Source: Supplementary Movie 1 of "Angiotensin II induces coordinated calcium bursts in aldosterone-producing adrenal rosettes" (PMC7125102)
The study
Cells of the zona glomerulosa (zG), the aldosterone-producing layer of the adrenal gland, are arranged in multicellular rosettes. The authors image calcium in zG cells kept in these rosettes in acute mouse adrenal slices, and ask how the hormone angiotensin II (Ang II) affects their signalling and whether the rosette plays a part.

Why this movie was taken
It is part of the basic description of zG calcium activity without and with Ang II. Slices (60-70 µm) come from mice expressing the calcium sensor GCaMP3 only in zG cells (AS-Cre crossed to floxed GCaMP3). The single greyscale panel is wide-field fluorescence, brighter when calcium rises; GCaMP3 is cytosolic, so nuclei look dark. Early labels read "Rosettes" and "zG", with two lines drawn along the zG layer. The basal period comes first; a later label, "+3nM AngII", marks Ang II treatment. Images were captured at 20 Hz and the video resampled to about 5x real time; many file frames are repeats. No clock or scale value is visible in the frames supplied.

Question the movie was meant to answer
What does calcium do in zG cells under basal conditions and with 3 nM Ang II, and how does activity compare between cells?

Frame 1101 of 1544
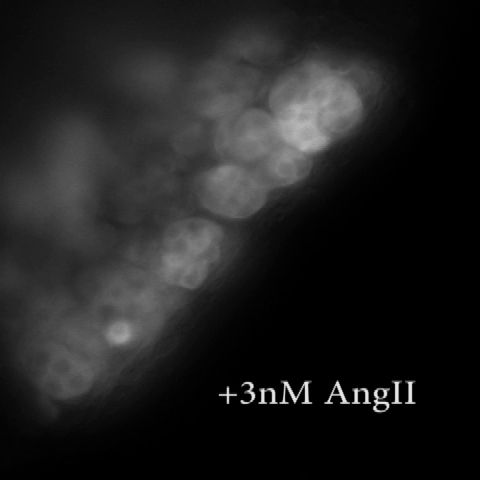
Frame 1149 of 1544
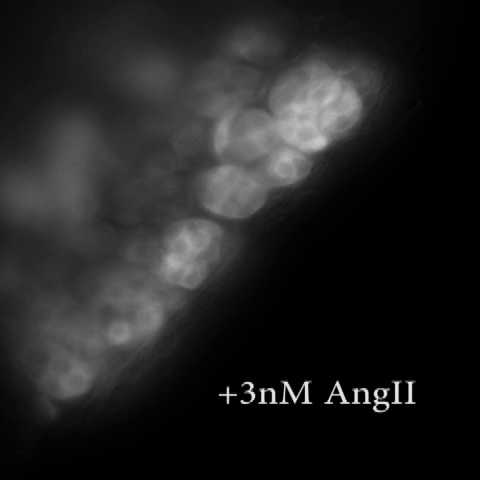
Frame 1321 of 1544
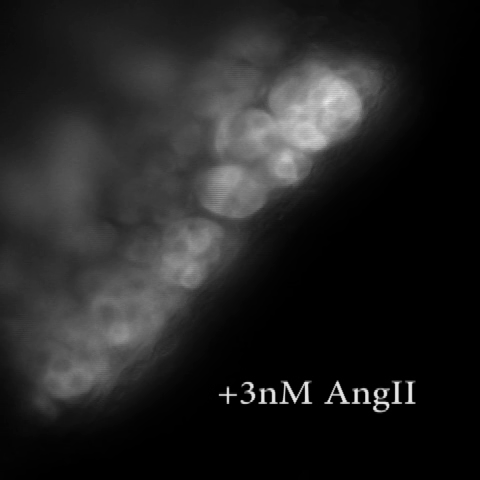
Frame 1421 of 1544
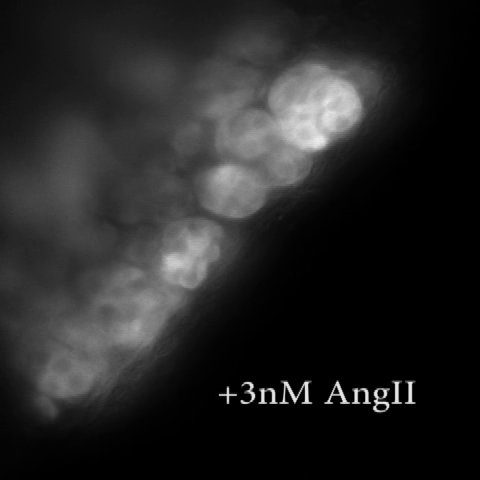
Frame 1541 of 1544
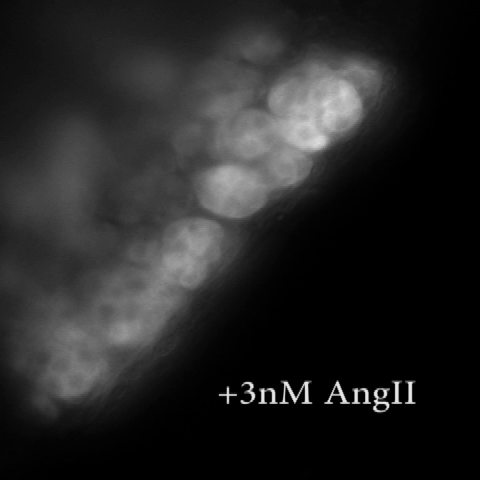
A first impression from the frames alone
One anatomical rosette behaves as at least two calcium subgroups. Seen: at 1101 the lower block of abutting cells rises with a fairly sharp edge along an internal boundary while the adjoining lobe changes little. At 1191 and 1463 the lower block is far brighter than the rest, and at other times the capsule-side lobe peaks instead. Notes: block and tip usually rise together, while the lobe is nearly independent. Inference: the unit of shared activity may be smaller than the visible cluster, set by which cells share junctions, or this may be two rosettes in one glomerulus. Wide-field scatter from one strong cell could exaggerate unity within the block.

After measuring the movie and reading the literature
Adrenal cell cluster fires in several small patches
In one rounded cluster of adrenal cells treated with angiotensin II, only 1 of 26 calcium events lit all six places measured, so the cluster fires as small overlapping patches, which fits earlier reports that synchrony is mostly between close neighbours.

The two-subgroup claim needs three tests: do events respect the line, is the block a unit, and does a border fixed in advance predict the grouping? The first two came out against it and the third is mixed. The staining that would tell one rosette from two cannot be run.

Ang II sets zG cells oscillating, and the paper proposes that the rosette coordinates them. In this one cluster I counted 26 events across six places: 8 only in the block, 4 only in the lobe, 14 in both, and 1 in all six. Wide-field scatter inflates the joint count, and a stricter rule gives 12, 4 and 10. The block is not a unit: of 19 events involving its lower or upper part, 12 involve one without the other. The tip and lower block usually rise together, in 14 of 16 lower-block events, but the tip can rise alone and also follows the lower lobe (r=0.61).

The reader's pictures are real. At 1102, 1192 and 1462 the lower block rises by 25-69 grey levels and the lobe by -6.5 to +3.5; at 1312 and 1348 the upper lobe rises by about 60. Drift and saturation are negligible. Mean correlation is 0.68 in the block, 0.55 in the lobe, 0.26 across and 0.02 to another rosette, but whole-block and whole-lobe traces still share r=0.44.

A border traced from quiet frames scores 0.079 (17% of random cuts as high) on its free route and 0.119 (3.3%) with another end point. A lobe circle is ordinary (39%). Borders chosen after looking reach 0.15, no more than the split inside the block, 0.151.

Seen: several overlapping patches, with at least five to six separable sources. Inferred: local, graded coupling between neighbours (about 55%). Two rosettes read as one remains possible (about 25%), since larger glomeruli can hold more than one. Cause and junctions are untested, and nothing here extends beyond one cluster and about 37 s, if the period is the paper's 0.5 Hz.

The source text equates clusters with rosettes, yet Fig 5c shows two clusters in what looks like one rounded group and Fig 6a boxes contain poorly locked pairs. The nearest paper, PMC11775451, already found most spikes independent and synchrony limited to cells about 5.6 um apart. What remains is a map of one cluster: an illustration, not a discovery.

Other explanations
1. Two rosettes, or two glomeruli overlapping in depth, read as one. FOR: a post-hoc border along the dark line at x about 320-323 scores 0.15, random 95th percentile 0.112; larger glomeruli can hold more than one rosette (PMC7125176). AGAINST: 14 of 26 events cross the line; the block splits internally; the freely traced quiet-frame border is ordinary (17%); r across is 0.26 versus 0.02 to a separate rosette. The deciding test, laminin and cadherin staining of this slice, cannot be run. About 25% as main cause.
2. Wide-field scatter. It inflates joint events and unity inside a patch, so 14 of 26 shared events is probably an overestimate. Subtracting local glare raised the internal block split from 0.151 to 0.289 but left the lobe-circle border ordinary (0.104; 40% of random cuts as high). It cannot make patches that fire alone. About 10% as main cause, a contributor anyway.
3. Only one active cell in the lower block (the reader's refuter). Lower cell, tip and upper block have separate events, so more than one source is active; the bright 1240 event is the lower source alone.
4. Independent oscillators of similar frequency. Distant pairs fit this; several near pairs exceed shifted-trace nulls at P<0.01, uncorrected. About 10%, and hard to separate from weak coupling in a short window.
5. Drift, saturation or splice: checks exclude the first two; a cut near 1099-1102 is possible and would touch only the first event.

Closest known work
Nearest: PMC11775451 (opened). Mouse slices, Calbryte: most spikes independent, 66 of 186 cells synchronised with at least one other, synchrony among cells about 5.6 um apart; it argues that dense gap-junction coupling would tie all cells in each rosette. Same: the shared unit is smaller than the rosette. Left as new: only a spatial map of patches in one cluster.
PMC7125102 (source, opened): rosette-scale clusters and phase-locking in text; Fig 5c and 6a already show within-group heterogeneity.
PMC7125176 (opened): about one rosette per glomerulus, 10-15 cells; some larger glomeruli have more than one. Anatomy only.
PMC12598149 (opened) and PMC12987613 (opened): osmolarity, and adherens junction stability; no sub-rosette calcium in the passages read.
PMC12643481, PMC12852535: search results only, not opened.

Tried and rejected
Two-unit model: rejected by 14 of 26 crossing events and 12 of 19 internal block splits. Lobe-circle border: 39-44% of random cuts as high (raw, derivative, glare-subtracted), 9.6% after common-mode removal, which forces negative correlations. Border traced from quiet frames: 0.079 (three end points converge on the same route, 17%), 0.119 (one end point, 3.3%), one failed to separate. Post-hoc circles and lines reach 0.15 but were selected from many. Plain k=2 clustering separated edge pixels; block plus top area appeared at k=3. Lobe upper/lower split: little contrast (0.012 raw, 0.063 glare), although NMF gives separate upper and right lobe sources. First NMF failed on an argument, rerun. Demixed event detection is sparse and misses 1138.

